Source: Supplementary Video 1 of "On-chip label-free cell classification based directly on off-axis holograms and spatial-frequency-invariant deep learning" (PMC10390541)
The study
The authors train convolutional neural networks to classify unstained cells directly from raw off-axis holograms, and compare this with classification from optical path delay (OPD) maps calculated from the holograms. OPD depends on cell thickness and refractive index.

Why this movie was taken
It is an example of classification during flow. Trypsinised human colorectal cancer cells, SW480 (primary adenocarcinoma) or SW620 (lymph node metastasis, same patient), are pumped through a microchannel 35 µm deep and 700 µm wide. No dye is used. Left: raw hologram, grey. Right: matching unwrapped OPD map, colour bar 0 to 1.0 µm (blue low, red high). The heading names the cell type; it appears to be the true identity. White boxes mark detected cells; the label on each box appears to be the class predicted from that panel's image (red text SW480, blue text SW620). Scale bar 10 µm. Recording was at about 20 frames per second; the printed clock runs from 0 to 24875.35 sec over 304 frames, so it may not be continuous.

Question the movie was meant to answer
How does each type of image perform for classifying flowing cells?

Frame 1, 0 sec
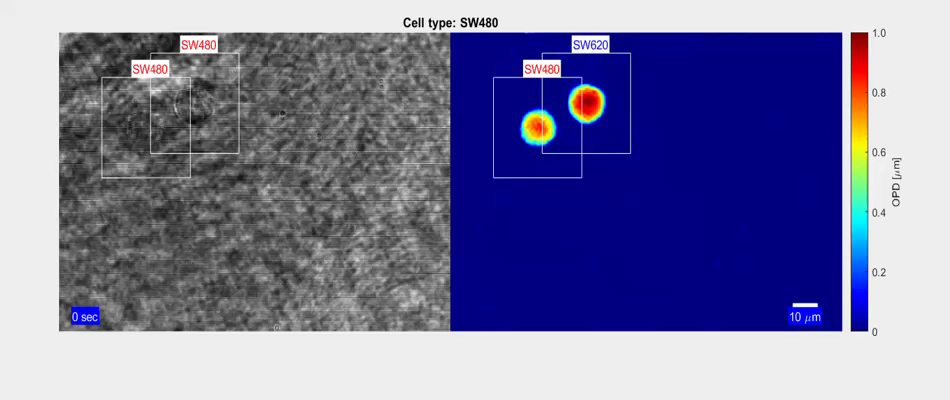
The system is a suspension of single human colorectal cancer cells carried through a shallow microchannel. SW480, from a primary tumour, and SW620, from a lymph node metastasis in the same patient, share a genetic origin, so any optical difference between them should be subtle. Trypsin cuts the adhesion proteins that hold cells to their substrate and neighbours. Without those anchors, cortical actomyosin tension typically pulls each cell into a ball, hiding the spread shapes that help distinguish the lines in culture. What remains is size and internal composition: protein-rich cytoplasm, nucleus and organelles slow light more than the medium does, so OPD, summed over a cell's area, reports roughly its dry mass. The experiment asks whether a network can read identity from this, or directly from the raw hologram.

Here two SW480 cells travel close together but separate, both rounded and about 14–15 µm across, comfortably smaller than the channel depth. Their OPD falls smoothly from centre to rim, as expected for detached, roughly spherical cells. One peaks near 0.8 µm, the other near 0.95 µm, so the second is probably thicker or denser, perhaps later in the cell cycle. The hologram network calls both SW480; the OPD network calls the higher-OPD cell SW620, suggesting that variation within one line can resemble the difference between lines.

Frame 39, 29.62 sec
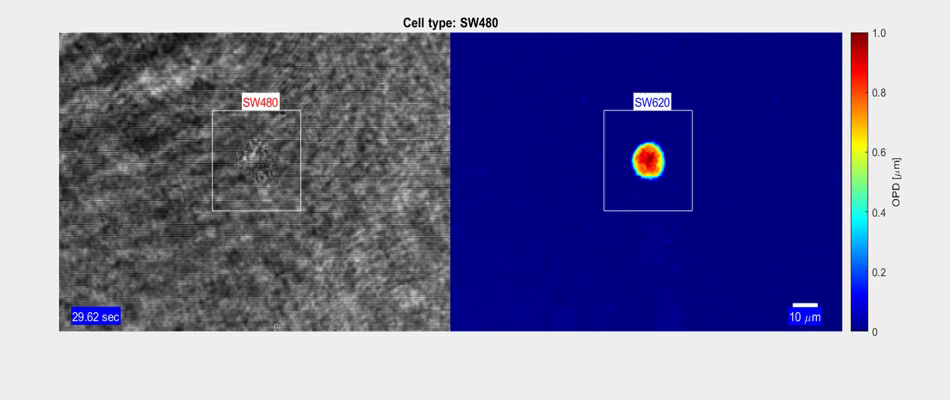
The channel delivers rounded SW480 cells one after another, and the flow carries each past over many pictures. After the first pair leaves, a cell about 12 × 13 µm crosses most of the field, and then a second, about 14 × 15 µm, enters on a different line. Both move about 4–5 µm per picture while the printed clock's steps lengthen evenly from 0.04 to about 1.5 s. The clock therefore probably adds up successive times instead of giving elapsed time; a true spacing near 0.04 s would mean roughly 110 µm/s.

Each cell keeps its outline, its peak near 0.9–0.95 µm and its steep rim, so neither visibly swells or loses dry mass. The interiors are patchy, perhaps from nucleus, organelles and vacuoles that differ in density, or from phase noise.

The hologram network calls every cell SW480. The OPD network corrects the denser cell of the first pair to SW480, calls the smaller newcomer SW620 throughout, and calls the second SW620 except in two pictures. Detached SW620 cells averaged smaller than SW480 in another study (14.4 against 16.9 µm; PMC6473482), so compact SW480 cells may resemble them. Peak OPD does not separate these cells, and the one the network corrected was the larger of its pair.

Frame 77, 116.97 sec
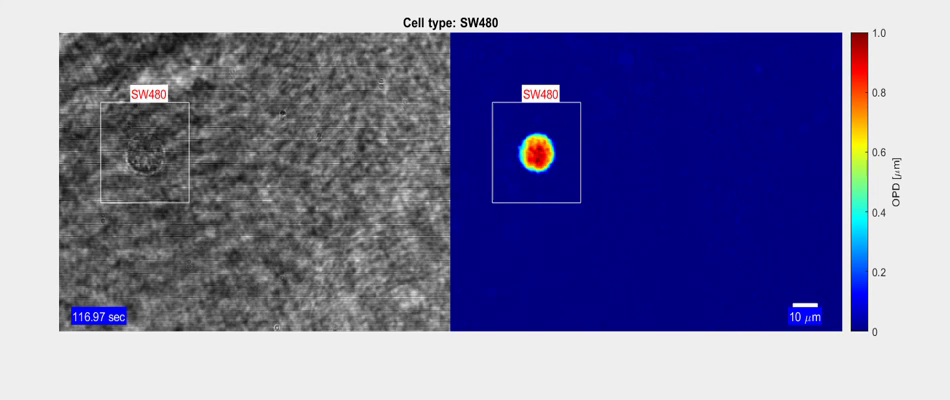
The flow carries individual SW480 cells along separate lines, and their apparent size varies more than their peak OPD. The compact cell leaves at about 14 × 15 µm while the OPD network switches to SW480 for four pictures and then back to SW620, so its answer can change without the cell changing. A larger cell follows, about 15 × 17 µm, with a similar peak near 0.95 µm but roughly a quarter more OPD summed over its area, as expected for a cell with more dry mass, perhaps later in the cell cycle.

A pair then enters. The denser one, now alone, is about 15 × 16 µm and keeps a peak near 0.95 µm, so it is transported with little internal change. Its partner moved about twice as far per picture, as expected if it rode nearer mid-depth, where channel flow is faster.

That partner is about as wide but reaches only roughly 0.4–0.55 µm, and its summed OPD is about half. It may have lost dry mass through a leaky membrane, as dying cells do. However, its hologram shows coarse bright grains that change from picture to picture, so it may lie out of focus and its phase may be poorly recovered.

The OPD network calls the larger cell and both of the pair SW480, including the faint one, so cell area may matter more to it than peak OPD. The hologram network still calls every cell SW480.

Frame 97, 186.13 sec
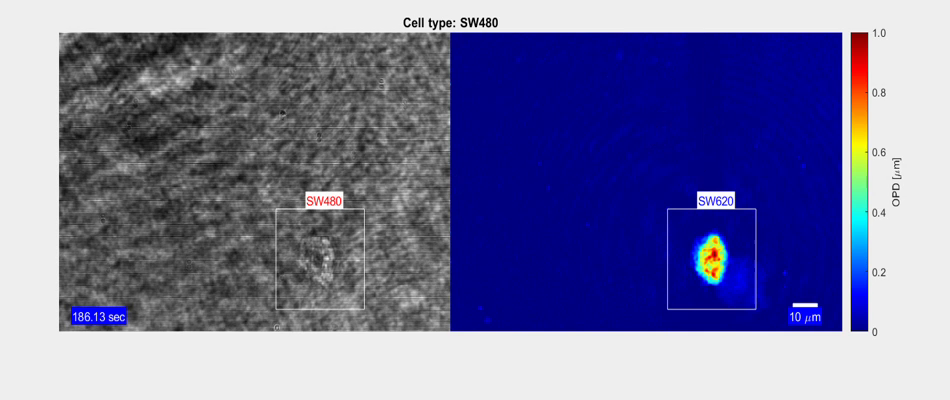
The flow clears the dense round SW480 cell from the field with its OPD still near 0.9–0.95 µm, then brings in bodies that are not smooth spheres. The first was a two-lobed body about 17 µm long, with one dense spot and a thinner lobe. Its lobe swung from one side of the dense part to the other and back again as it travelled, so the body probably turned or rocked in the velocity gradient between the channel walls. It may be a blebbing or fragmenting dying cell, or a small clump; no break-up was seen.

The current, separate cell is elongated, about 13 × 20 µm, with patches near 0.95 µm in a lower-OPD body. Its long axis appears to lengthen from about 17 to 20 µm over three pictures; rotation into view or better phase recovery is likelier than real stretching. It may be incompletely rounded, damaged or two attached cells. The faint haze beside it could be a dilute bleb, leaked material or out-of-focus debris.

The OPD network calls both SW620. This cell's area exceeds that of the departed, correctly called cell, so area is not the only thing it responds to; uneven density or outline may matter too. The hologram network still calls both SW480.

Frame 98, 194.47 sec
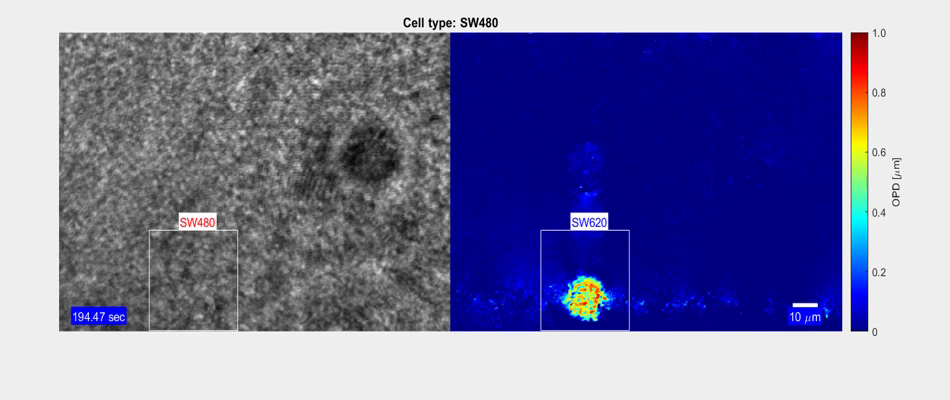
The flow now presents a different SW480 cell, broad and nearly round at about 17 µm across, as expected for a detached cell pulled into a ball by cortical tension. It is unlikely to be the elongated cell rounding up, because the hologram background has changed too, suggesting another field or recording. Its OPD is patchy, mostly about 0.5–0.9 µm, with a ragged edge rather than a smooth central dome. Organelles, vacuoles or surface blebs could contribute, but reconstruction noise is likely here, since speckle extends beyond the cell along its row and column. I would not infer damage or leakage from this picture.

The OPD network calls this cell SW620, so an elongated outline is not needed for the error; real unevenness or noise in the map could each explain it. The hologram network correctly calls it SW480, although the cell is barely visible there. Its phase may still be encoded in the fine fringes, but a contribution from the background cannot be excluded.

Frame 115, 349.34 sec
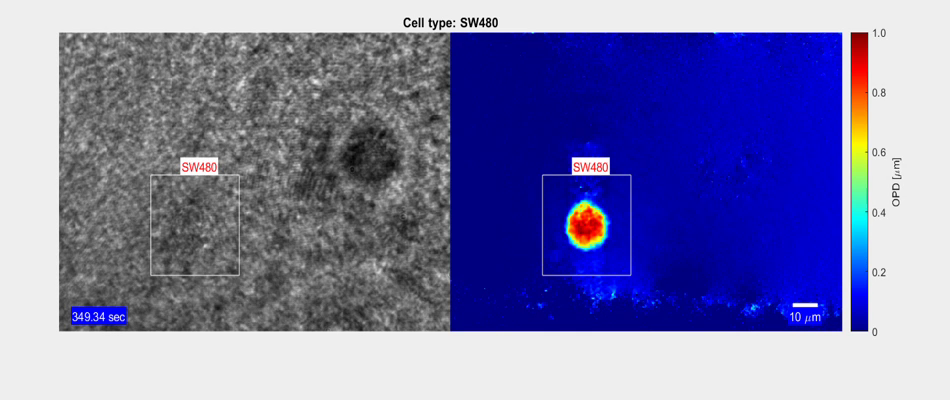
The flow carries one intact SW480 cell about 29 µm along the channel at a fairly steady pace, and its OPD map clears on the way. The patchy, ragged map becomes a dense centre near 0.9–0.95 µm that falls to an even rim, about 17 × 20 µm across. The cell is not gaining mass, since growth takes hours. Its leading side smooths first as it leaves a speckled band that stays in place, so most of the earlier raggedness was reconstruction noise. A faint disc about as wide as the cell stays fixed ahead of it, so that is probably a processing ghost and not another cell. The slightly oval outline persists, perhaps from incomplete rounding after trypsin.

The OPD network switches from SW620 to the correct SW480 once the leading half of the cell clears the noise, which supports noise as the cause of that error. The hologram network, until now always correct in the pictures described, lapses twice to SW620 before returning to SW480. Since the cell hardly changes, those lapses probably come from how its fringes combine with the local background.

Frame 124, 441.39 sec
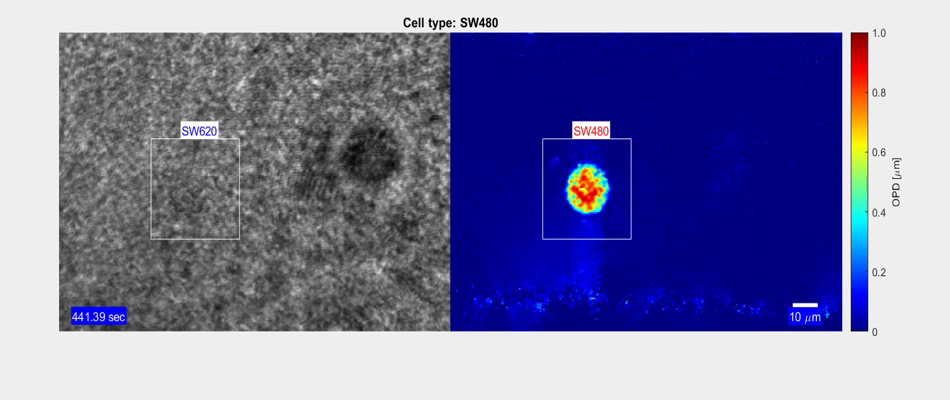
The flow carries the same SW480 cell another 14–15 µm at a steady pace, with no visible change in its slightly oval outline, about 17 × 20 µm. A small, faint body beside it, perhaps a vesicle or debris, goes from trailing to leading and so moves more than twice as fast. The cell probably rides closer to a wall, where flow is slower, as expected if it is sinking.

Its dense centre gradually breaks into patches of about 0.6–0.95 µm. Mass loss is unlikely, since the rim stays sharp and no leaked halo appears. Slow tumbling or a focus shift could expose organelle-scale unevenness, but phase noise remains likely.

The patchiness now appears well beyond the speckled band, so that band is not its only source. The OPD network still answers SW480, so patchiness alone does not cause its errors. The hologram network changes to SW620 and stays there, a sustained error rather than a brief lapse, still probably tied to its weak, background-dependent signal.

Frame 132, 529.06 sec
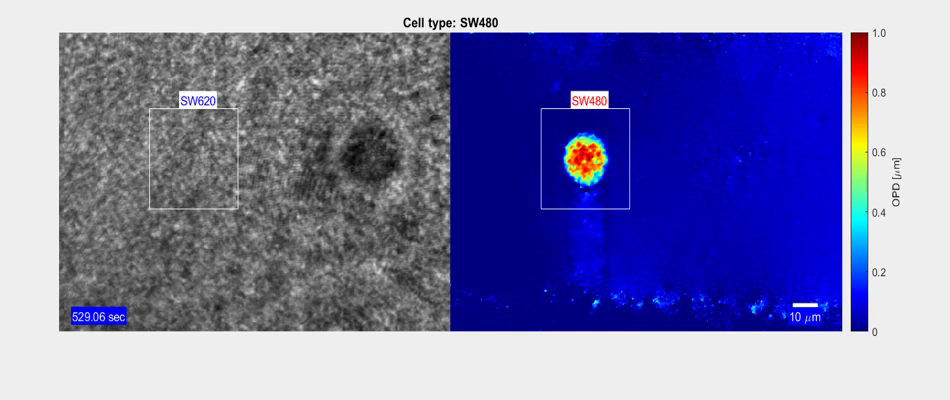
The flow carries the same SW480 cell another 12 µm or so at much the same pace, and the cell holds its slightly oval form and dense core near 0.9–0.95 µm. The faint body beside it keeps pulling ahead at more than twice the cell's speed, which again fits the cell riding nearer a wall.

The dense patches rearrange from one picture to the next, and the core briefly reads lower and then recovers. Slow tumbling would shift them more smoothly, so I now favour phase noise over real organelle structure. A faint straight-sided band behind the cell matches its width, as a phase-processing artefact would, so I would not read it as leaking cytoplasm. The stationary dark spot nearby adds only flickering speckle to the OPD map and is probably debris, not a cell.

The OPD network answers SW480 throughout. The hologram network answers SW620 apart from one brief SW480 call, so its error is not completely sustained, and nothing visible in the cell explains the switch.

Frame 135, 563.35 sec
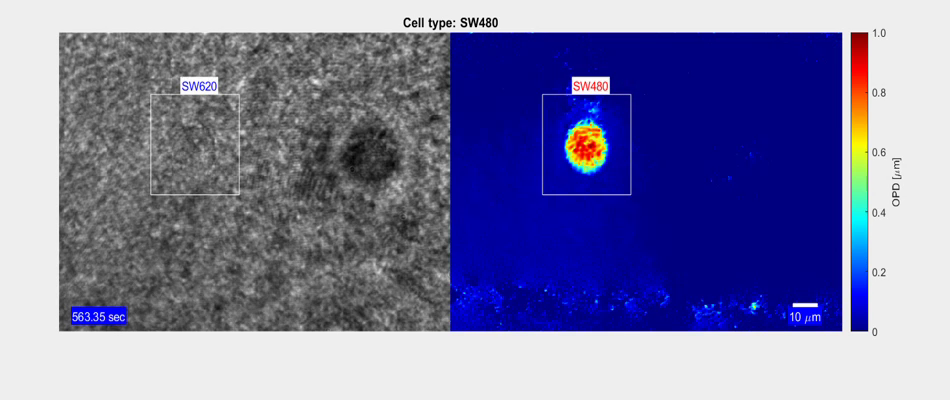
The flow carries the same intact SW480 cell about 5 µm farther at nearly its earlier pace, with no sign of attachment or swelling. It keeps its sharp rim, slightly oval outline and core near 0.9–0.95 µm, so its dry mass probably stays much the same.

A faint patch, mostly 0.2–0.3 µm, appears against its leading edge only in the latest picture. A surface bleb or captured debris is possible, but the straight band behind the cell vanishes and the background drops at the same moment, so a shift in phase reconstruction is more likely.

One picture earlier, the detector also marks the stationary speckled band upstream, and both networks call it SW620. No compact, cell-like dome lies there and the detection disappears, so this is probably noise. If the networks offer only these two classes, even a non-cell must receive an identity.

For the real cell, the OPD network still answers SW480 correctly and the hologram network SW620.

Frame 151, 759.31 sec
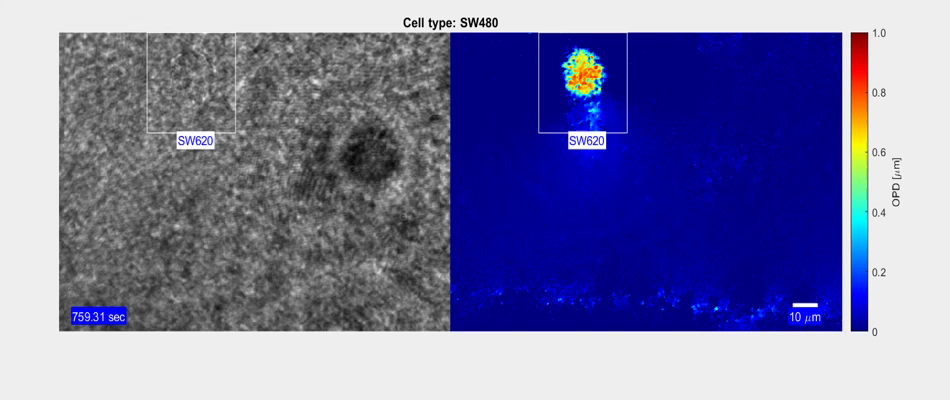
The flow carries the same SW480 cell about another 30 µm at almost its earlier pace, so it remains freely suspended. Its outline stays near 17 × 20 µm, but its core falls from about 0.9–0.95 µm to a patchy 0.6–0.8 µm, mostly in the second half of the run. Unchanged area with lower OPD could mean lost dry mass through a leaky membrane. However, the cell is nearing the edge of the field and its rim is ragged, much as when it entered through the noisy opposite edge, so poorer phase reconstruction is more likely.

The faint leading patch fades, then a similar one appears behind the cell and keeps pace about 15 µm from its centre. An attached bleb carried round by rotation is possible, but no passage around the cell is visible; an artefact tied to the cell seems likelier.

The OPD network switches to SW620 as the core drops and, apart from one picture back at SW480, stays wrong, linking its error to the altered map rather than a change of identity. The hologram network mostly says SW620, with one brief SW480 call.

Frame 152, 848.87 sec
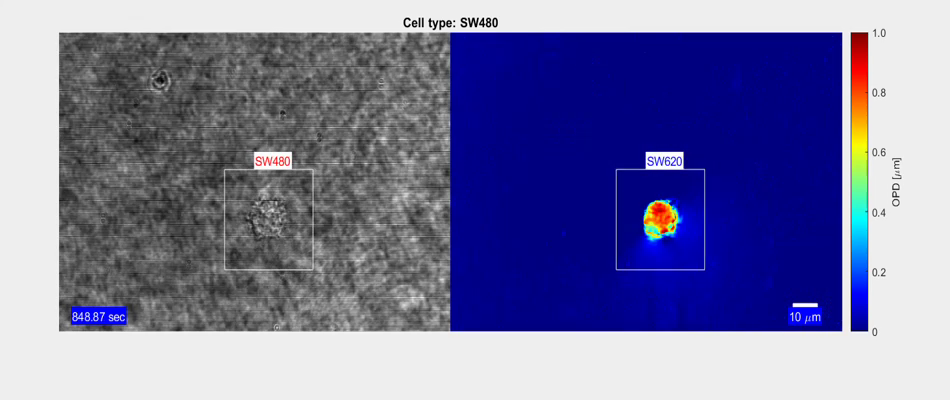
The flow now presents a different SW480 cell in another field or recording, since the hologram background has changed completely. This cell is smaller, about 14 × 17 µm. Its hologram shows a granular body with a knobbly outline, so small surface blebs, which are common after trypsin, or coarse organelles are possible.

Its OPD map looks lopsided, with material near 0.9 µm off-centre and a sector of about 0.4–0.5 µm at the opposite rim. A sharp step separates the two, and tiny dense spots sit along one rim. An eccentric nucleus would usually grade into the cytoplasm, so these abrupt edges look more like phase-unwrapping errors than real gaps in mass, even though the surrounding OPD is quiet. The faint haze beside the cell is too weak to establish leakage.

The OPD network miscalls this cell SW620 despite the quiet background, so background speckle is not necessary for its error; the distorted map or compact size may contribute. The hologram network correctly answers SW480 where the cell itself is plainly visible, which fits the suggestion that its earlier lapses came from weak signal.

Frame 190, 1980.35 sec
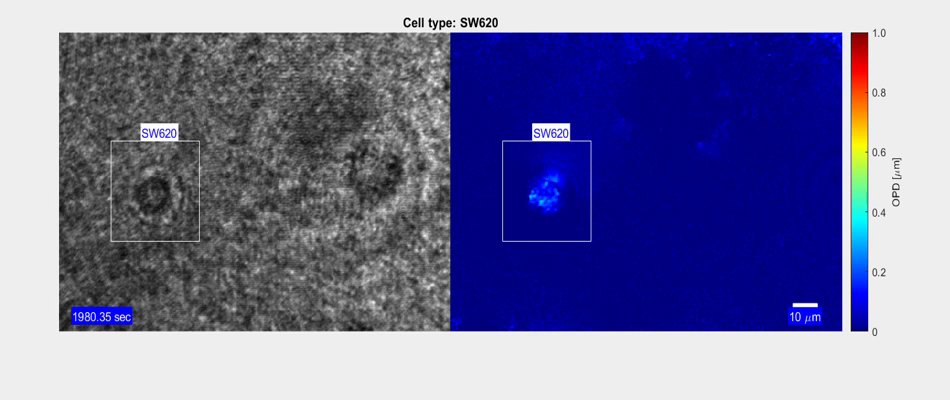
The flow clears the SW480 run and brings in the first body identified as SW620. The granular SW480 cell first drifts only about 1 µm and keeps its knobbly hologram, while its OPD map changes abruptly from lopsided to a smooth dome near 0.95–1.0 µm. Most of the lopsidedness was therefore a phase-reconstruction error, and the OPD network changes from SW620 to SW480 with it. The cell then starts to move, about 11 µm along over three pictures, leaving a faint disc exactly where it had rested. A processing ghost is likelier than shed membrane. A further dense, slightly oval cell, about 15 × 17 µm, crosses about 90 µm of the channel with its dome intact, about 6 µm per picture. Both networks call all these smooth-domed cells SW480.

The SW620 recording opens with a box around a fixed dark patch where no cell-like dome is visible, and both networks still answer SW620. The first clear body is about 14–16 µm across in the hologram but reaches only 0.1–0.4 µm, patchily. A smaller or rounder phenotype cannot explain so little OPD. A leaky, dying cell is possible, but its concentric diffraction rings show defocus, and phase recovery may have failed. Both networks answer SW620 correctly, though the OPD network has also given that answer to ragged SW480 maps.

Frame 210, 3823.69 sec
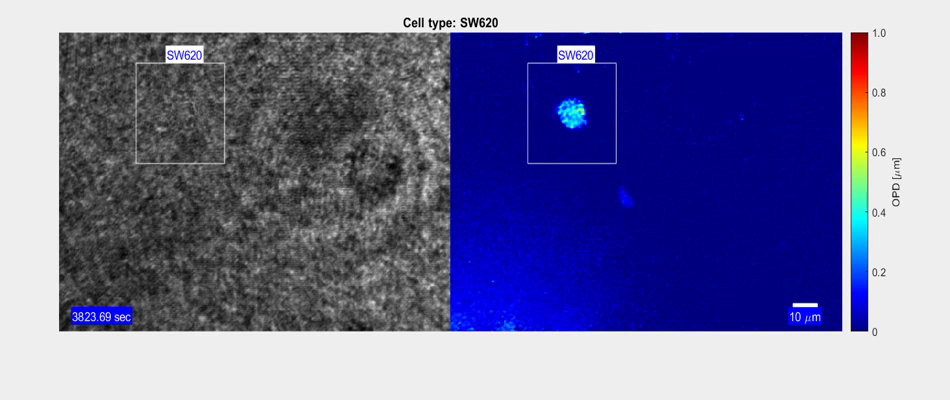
The flow now brings a run of rounded SW620 cells in pulses: each arrives with long steps, up to about 16 µm, then slows to about 2 µm per picture before others replace it. Most are about 11–13 µm across, smaller than most of the SW480 cells seen earlier. Detached SW620 cells were also smaller than SW480 in another study (14.4 against 16.9 µm; PMC6473482). Their OPD rises from 0.1–0.4 µm in the ring-bearing bodies to about 0.3–0.65 µm in later cells. These are mostly different cells, so this is not one cell gaining mass. The lower values coincide with visible defocus rings, favouring poor phase recovery over leakage. Even the better maps stay patchy and rather flat instead of domed, so I would not infer dilute cytoplasm.

One two-lobed body has higher OPD between its lobes, where a cleavage furrow should thin. By the next picture it has resolved into two round cells, which then draw about 26 µm apart. They were separate cells that overlapped in projection and moved at different speeds, not a cell dividing or a firmly attached pair.

The OPD network calls every boxed cell SW620. The hologram network briefly miscalls a ring-bearing cell SW480, and it gives that answer to one of the separating pair in all four pictures where it is boxed, but not to its neighbours, so the shared background does not alone fix its answer.

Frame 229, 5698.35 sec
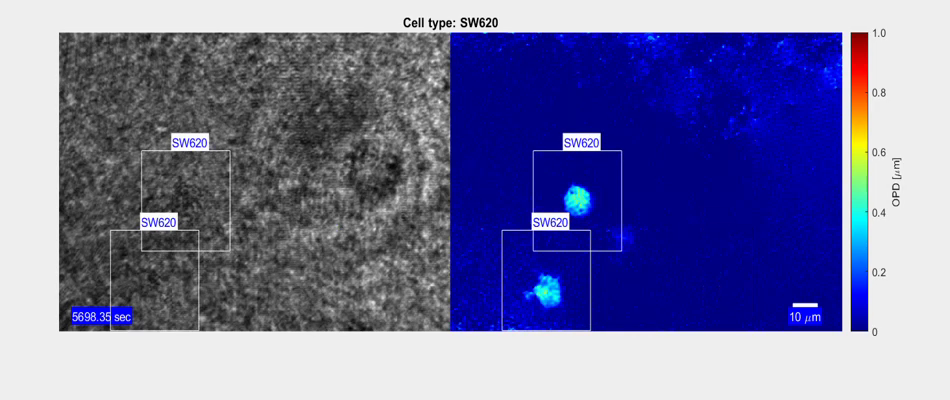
The flow pushes several separate, rounded SW620 cells through one field in pulses, each slowing after it enters, and their apparent mass varies more with phase recovery than with physiology. The final two almost stop, and their OPD falls in step from about 0.5–0.75 µm to 0.3–0.5 µm while their outlines change little. Two cells losing matching mass at once through leaky membranes is unlikely; a shared reconstruction or background shift fits better. One keeps a side projection about 4 µm long through this drop, so it is probably a real bleb or attached debris.

Before them, a separate slightly oval cell, about 13 × 16 µm, swings between about 0.6 and 0.9 µm from one picture to the next while its area stays almost constant. No cell gains and loses half its dry mass that quickly, so its high readings do not show that it is unusually dense. The OPD network calls it SW620 at both extremes, so high OPD alone does not make it answer SW480.

An earlier compact cell advances about 30 µm as the hologram network goes from SW620 to SW480 and back, although the cell keeps its size. That again suggests its answer depends on local background or weak fringes.

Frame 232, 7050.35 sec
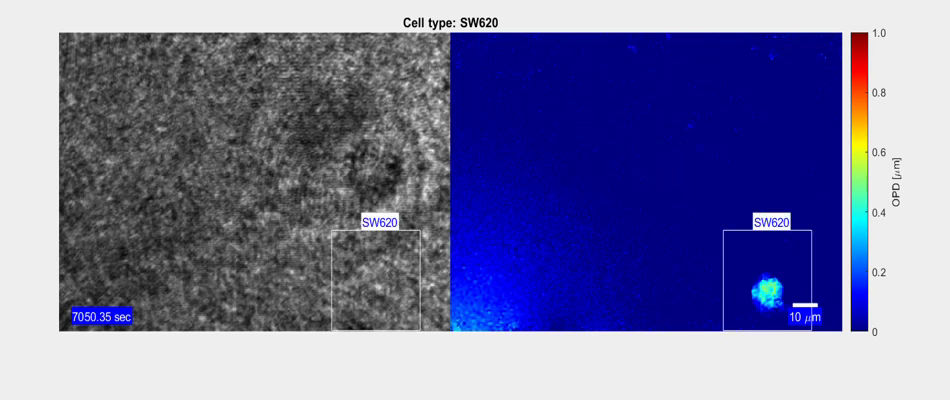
The flow brings through a series of separate SW620 cells, and they differ more in shape than in apparent mass. Two compact cells, about 10–12 µm across, are followed by a three-lobed one about 14 × 16 µm, then by the current nearly round cell, about 12–13 µm. The last is not plausibly the lobed cell rounding up, because it lies more than 50 µm away across the channel and about as far upstream, while laminar flow should carry cells downstream with little sideways shift. The lobed outline stands in a quiet background, so it is probably partly real: surface blebs, incomplete rounding after trypsin, or early breakdown of a dying cell. It appears in a single picture, so an error in that map cannot be excluded.

All stay patchy, peaking near 0.4–0.6 µm, so irregular shape brings no clear loss of OPD. The broad haze upstream of the current cell is detached from it and spans tens of micrometres, favouring a background phase error over leaked cytoplasm.

Both networks call every boxed cell SW620, despite the shape differences. For the OPD network this could still reflect its habit of giving patchy or compact maps that answer.

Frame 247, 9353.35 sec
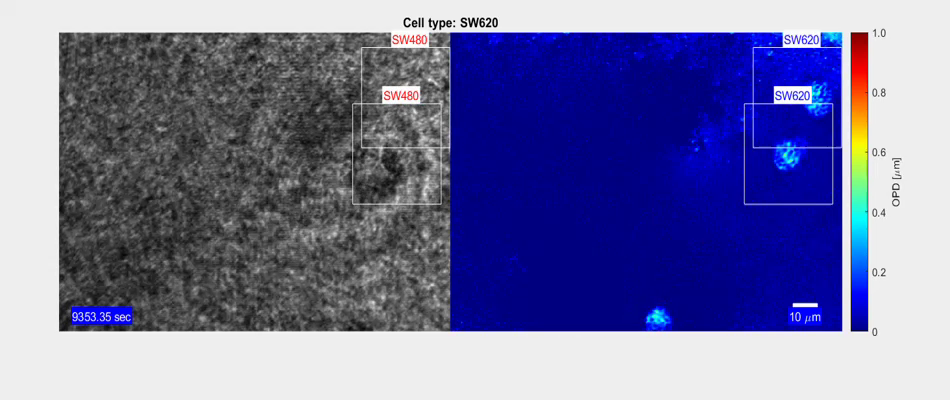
The flow carries the round SW620 cell on for almost 40 µm, slowing as it goes, with a second compact cell following on its own line. Both are about 11–13 µm, as expected for detached cells held round by cortical tension, and the leading one reaches about 0.6–0.7 µm. In a single picture both then turn into faint streaks along the same axis, although the picture before showed them intact. Shear or leakage striking two cells at once is unlikely, so phase recovery probably failed. Another compact cell then passes with an even outline.

A trio enters last and slows to near rest: over the final pictures they keep nearly the same arrangement and shift only 2–3 µm. The boxed pair lies about 25 µm apart, so they are neither attached nor dividing, and their patchy 0.2–0.45 µm gives no secure sign of leakage.

The OPD network calls every boxed cell SW620. The hologram network wavers over the same cells: the first one and its streak are called SW480 in three pictures, and the pair goes from SW480 to SW620, then to mixed calls and back to SW480. Its errors gather around a fixed dark patch, so local background probably contributes, but correct calls also occur there, so the patch does not decide the answer.

